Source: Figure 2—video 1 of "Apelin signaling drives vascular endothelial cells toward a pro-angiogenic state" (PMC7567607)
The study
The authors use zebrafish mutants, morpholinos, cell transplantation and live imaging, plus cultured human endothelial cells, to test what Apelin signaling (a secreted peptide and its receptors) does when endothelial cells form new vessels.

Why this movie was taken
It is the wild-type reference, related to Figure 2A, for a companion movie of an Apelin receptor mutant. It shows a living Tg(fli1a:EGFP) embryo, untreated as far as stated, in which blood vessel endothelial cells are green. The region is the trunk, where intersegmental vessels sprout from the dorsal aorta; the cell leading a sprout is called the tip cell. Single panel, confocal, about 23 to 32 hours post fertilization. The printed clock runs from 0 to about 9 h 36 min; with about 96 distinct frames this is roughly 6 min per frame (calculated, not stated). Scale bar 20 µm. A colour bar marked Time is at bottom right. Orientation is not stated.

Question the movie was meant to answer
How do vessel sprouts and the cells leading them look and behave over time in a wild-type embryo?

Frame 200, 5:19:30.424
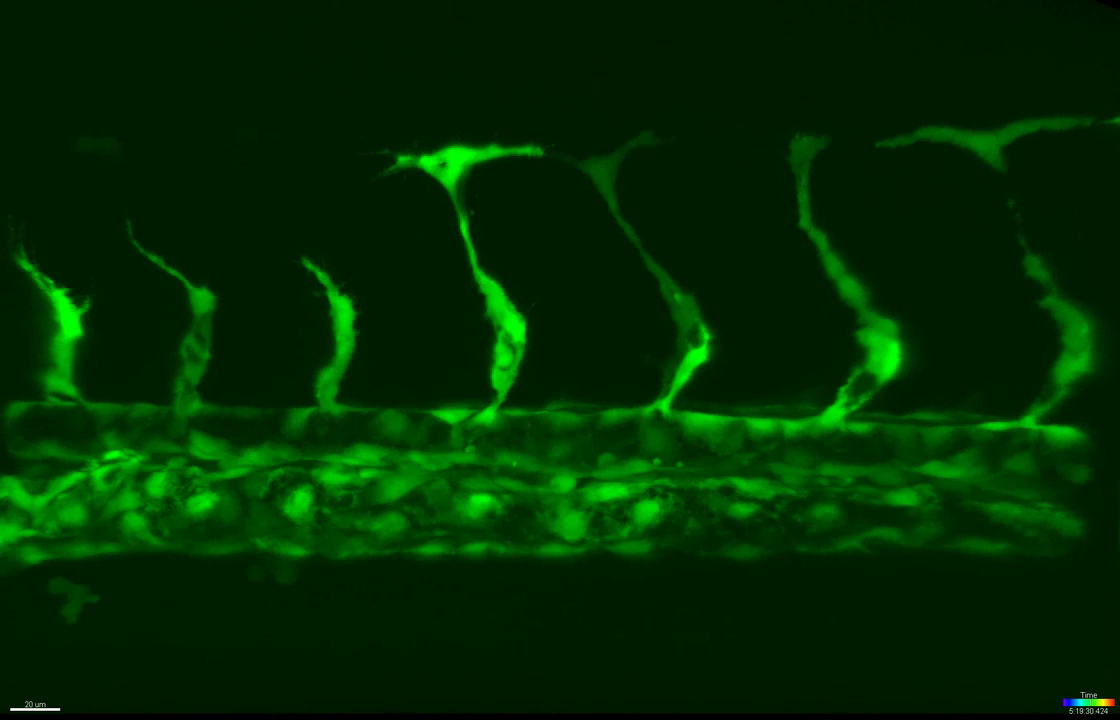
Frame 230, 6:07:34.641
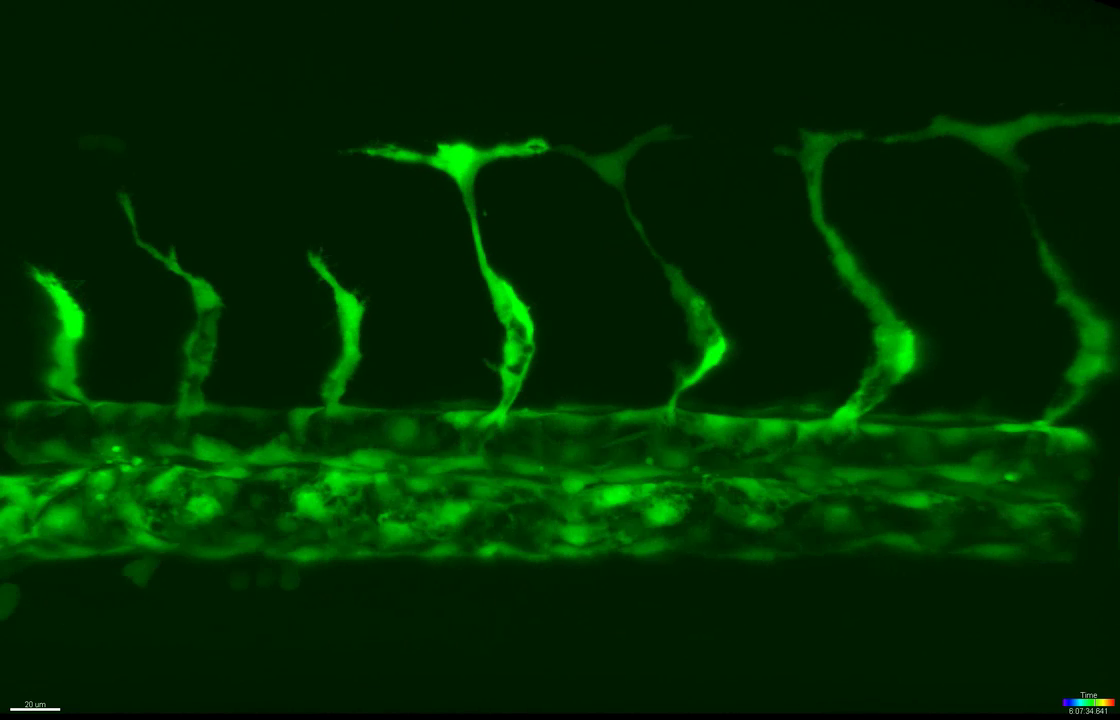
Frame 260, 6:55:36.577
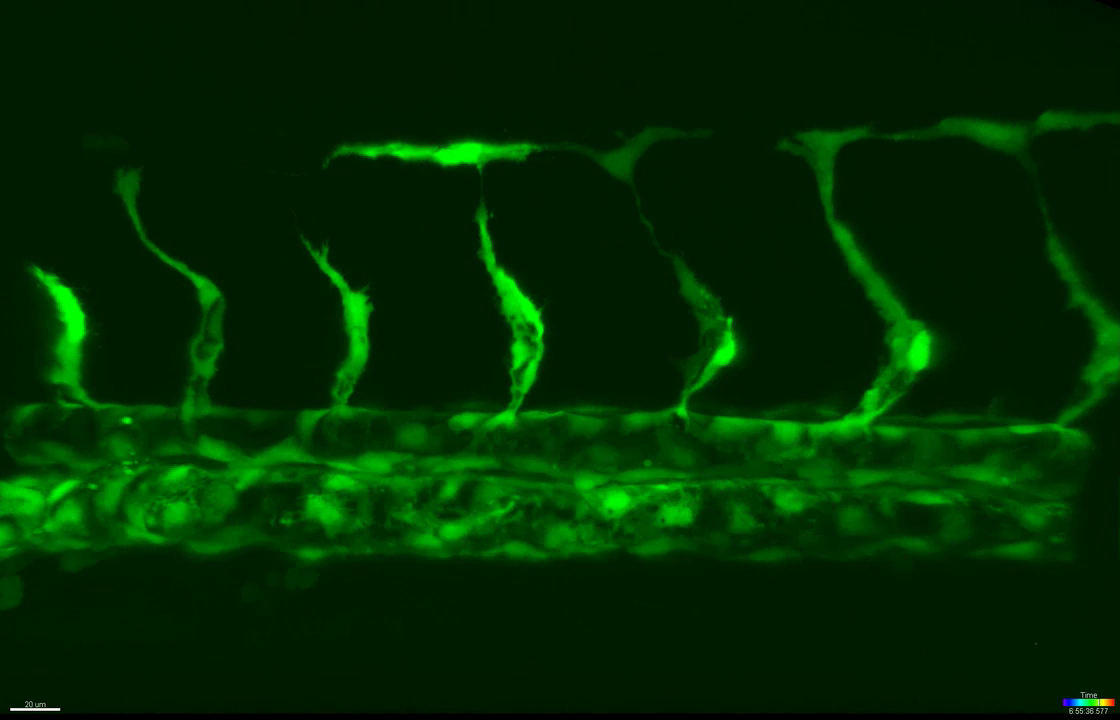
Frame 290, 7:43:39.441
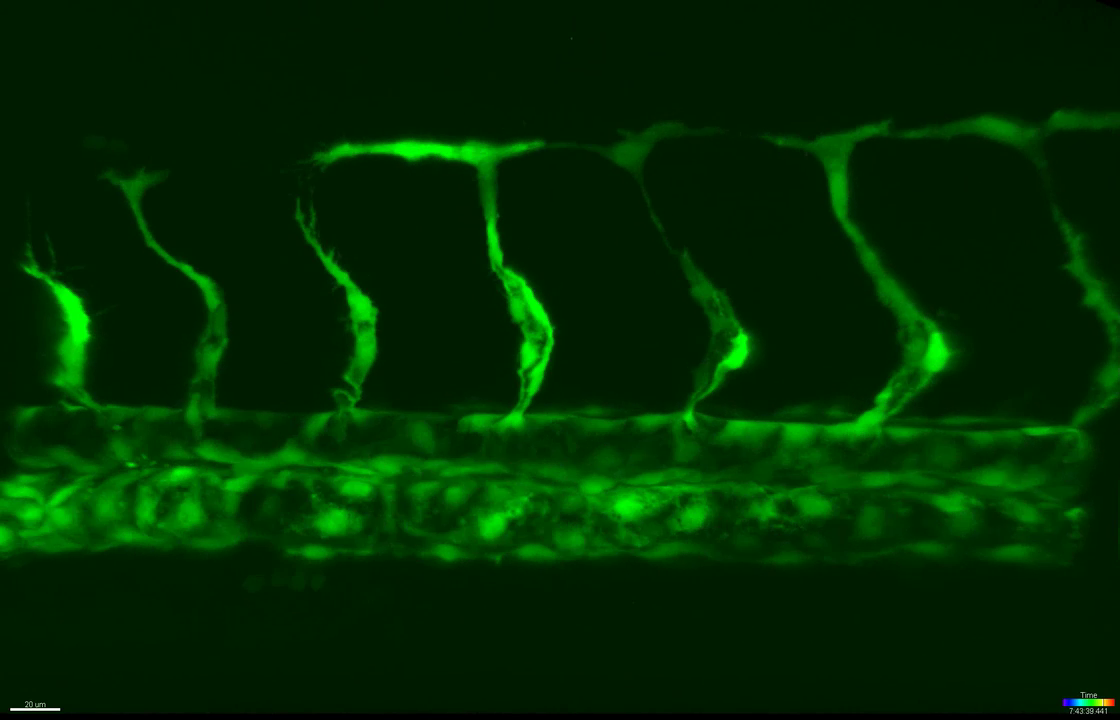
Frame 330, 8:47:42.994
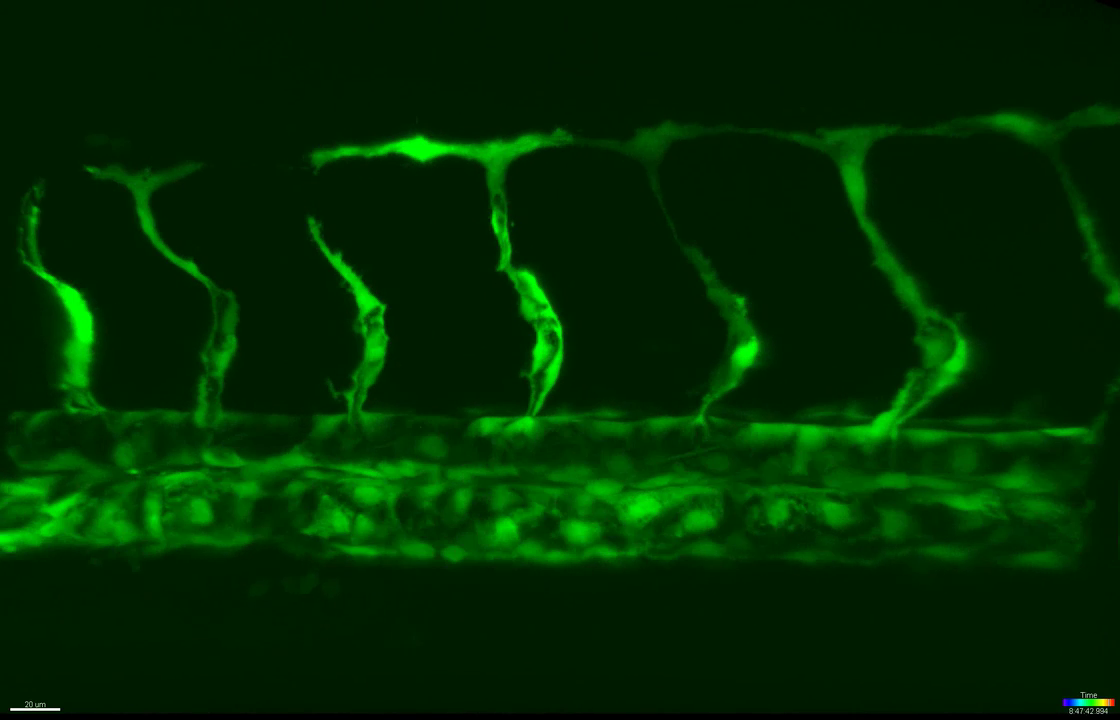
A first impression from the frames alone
Wild-type lead cells nearly detach from the cells behind them, with different outcomes. Seen: three shafts thin to threads while lead cells spread dorsally. The longest beads and shows gaps around frames 195-206, then thickens. The brightest nearly vanishes at frame 257 and is a shaft several micrometres wide by frame 277. The two-tone thread stays thin from about frame 216 to the end. Established: weakened endothelial adhesion can let sprout cells separate, so near-separation in a reference embryo sets the baseline for calling detachment a mutant defect. Inference: lateral arms pull faster than rear cells advance, and rear cells then use the strand as a track. Cytoplasm flowing back from the lead cell could also restore the shaft.

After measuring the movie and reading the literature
Leading vessel cells briefly hang by threads
In one normal zebrafish embryo, three of five vessel sprouts that reached the top of the trunk thinned to a thread behind the leading cell, in two of them the green label briefly fell below what the movie can show, and the shafts then refilled quickly, slowly or hardly at all.

What cannot be shown comes first. There is no membrane or junction label, no cutting experiment and no second wild-type movie, so whether a strand broke, whose strand it was and what force thinned it are untested. A detectability test also came out against calling the gaps breaks: filopodia-like structures carry only about 3-5% of body brightness, which in the longest sprout would be about 4-6 grey levels, below the cut-off used.

What is seen: as sprouts reach the dorsal side the lead cell spreads into a T and the shaft behind it is drawn out. This became a thread in 3 of 5 arrived sprouts of one embryo. The movie has 37 distinct time points, 16 min apart. In the longest sprout the shaft fell from 258 to 31 units, background being about 28, in one step, leaving beads. Four time points, about 48 min, show stretches near the floor. In the brightest sprout 5.1 µm fell to the floor at one time point, was a faint thread 16 min later and a column over 4 µm wide after another 16 min. The two-tone thread stayed thin. Two other sprouts, one followed only briefly, kept a shaft.

Rear fronts rose in all three threads, though the rates are rough. In the brightest sprout a fan-shaped front sat on the thread and the refilled column was dimmest dorsally, favouring filling from the rear. In the longest, a dim process also came down from the lead cell. Followers using the strand as a track is therefore plausible but inferred.

The pulling idea fares worse. The two-tone thread was kinked by up to 3.8 µm, and the bright lead cell kept lengthening sideways while its shaft thickened. The mutant movie cannot test any of this, as its sprouts barely arrive.

The source paper does not discuss threads. Its Figure 2A, opened and enlarged, shows the faint two-tone shaft at 32 hpf without comment, and no gap or refill. Figure 1 and two supplements add nothing decisive. The nearest paper opened describes wild-type cells crawling over one another, and dissociation only in VE-cadherin mutants. What remains is a caution from one embryo: in a cytosolic reporter, an apparent gap under an hour should not alone be scored as detachment.

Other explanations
1. True scission with reconnection: candidate in G (1 of 5; four time points), weaker in D (1 of 5; one time point). About 12%, lowered after a new test. For: beads, signal at the floor over 5-15 µm. Against: thin structures (filopodia-like) around D's tip have median signal about 3-5% of body brightness (up to 12% at one time point that includes thicker structures); at G's body brightness of 127-135 that is about 4-6 levels, at or below the cut-off of 8 used. The floor takes nearly only two values, 27 and 28, as expected of a clipped or compressed black level. A filopodium-sized tether in G would be nearly invisible.
2. Lead-cell backflow as sole refill: about 10%. For: G's descending process. Against: D's ventral-high gradient.
3. Late cytokinesis bridge (PMC4610218): about 5%. No rounding or pinching seen in the shaft, but 16 min sampling could miss it.
4. Bleaching, focus or display explaining the thinning itself: about 3%. F and the rear cells stay bright. Z-range cannot be checked in a projection.

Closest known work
Nearest: PMC6119192 (opened). Same: wild-type sprout cells move over each other by junction-based lamellipodia, and followers are tracked after the tip cell arrives dorsally. Differs: tip/stalk dissociation is given as a cdh5 mutant phenotype. Left as new: a wild-type case of 3 of 5 near-threads, with timing and outcome.
PMC8380458 (opened): wild-type cell pairing; stalk cells detach from the aorta in rasip1 mutants. Differs: other end, mutant.
PMC4610218 (opened): thin bridge after division. Differs: mitotic.
PMC2685470 (opened): VE-cadherin knockdown disturbs connections; no wild-type threads in the passages read.
PMC11841990 and PMC3471071 (opened): nothing matching in the passages read.
Blum 2008 and Sauteur 2014, recalled as the likeliest sources, did not come up in the searches and were not read.

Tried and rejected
Arm tension as general cause: kinked in E, span grows during refill in D. Bleaching: rejected. Scission as proven: rejected by the filopodium detectability test. Mitotic rounding: not seen. Failures: arm-span mask lost the lead cell at frames 255 and 265, so no span at the minimum; D's first window missed the true minimum, remeasured; threshold front fits are rough, and D's jumps; B's path tracking failed at 325, checked by eye; G's late values invalid. Mutant movie: uninformative.

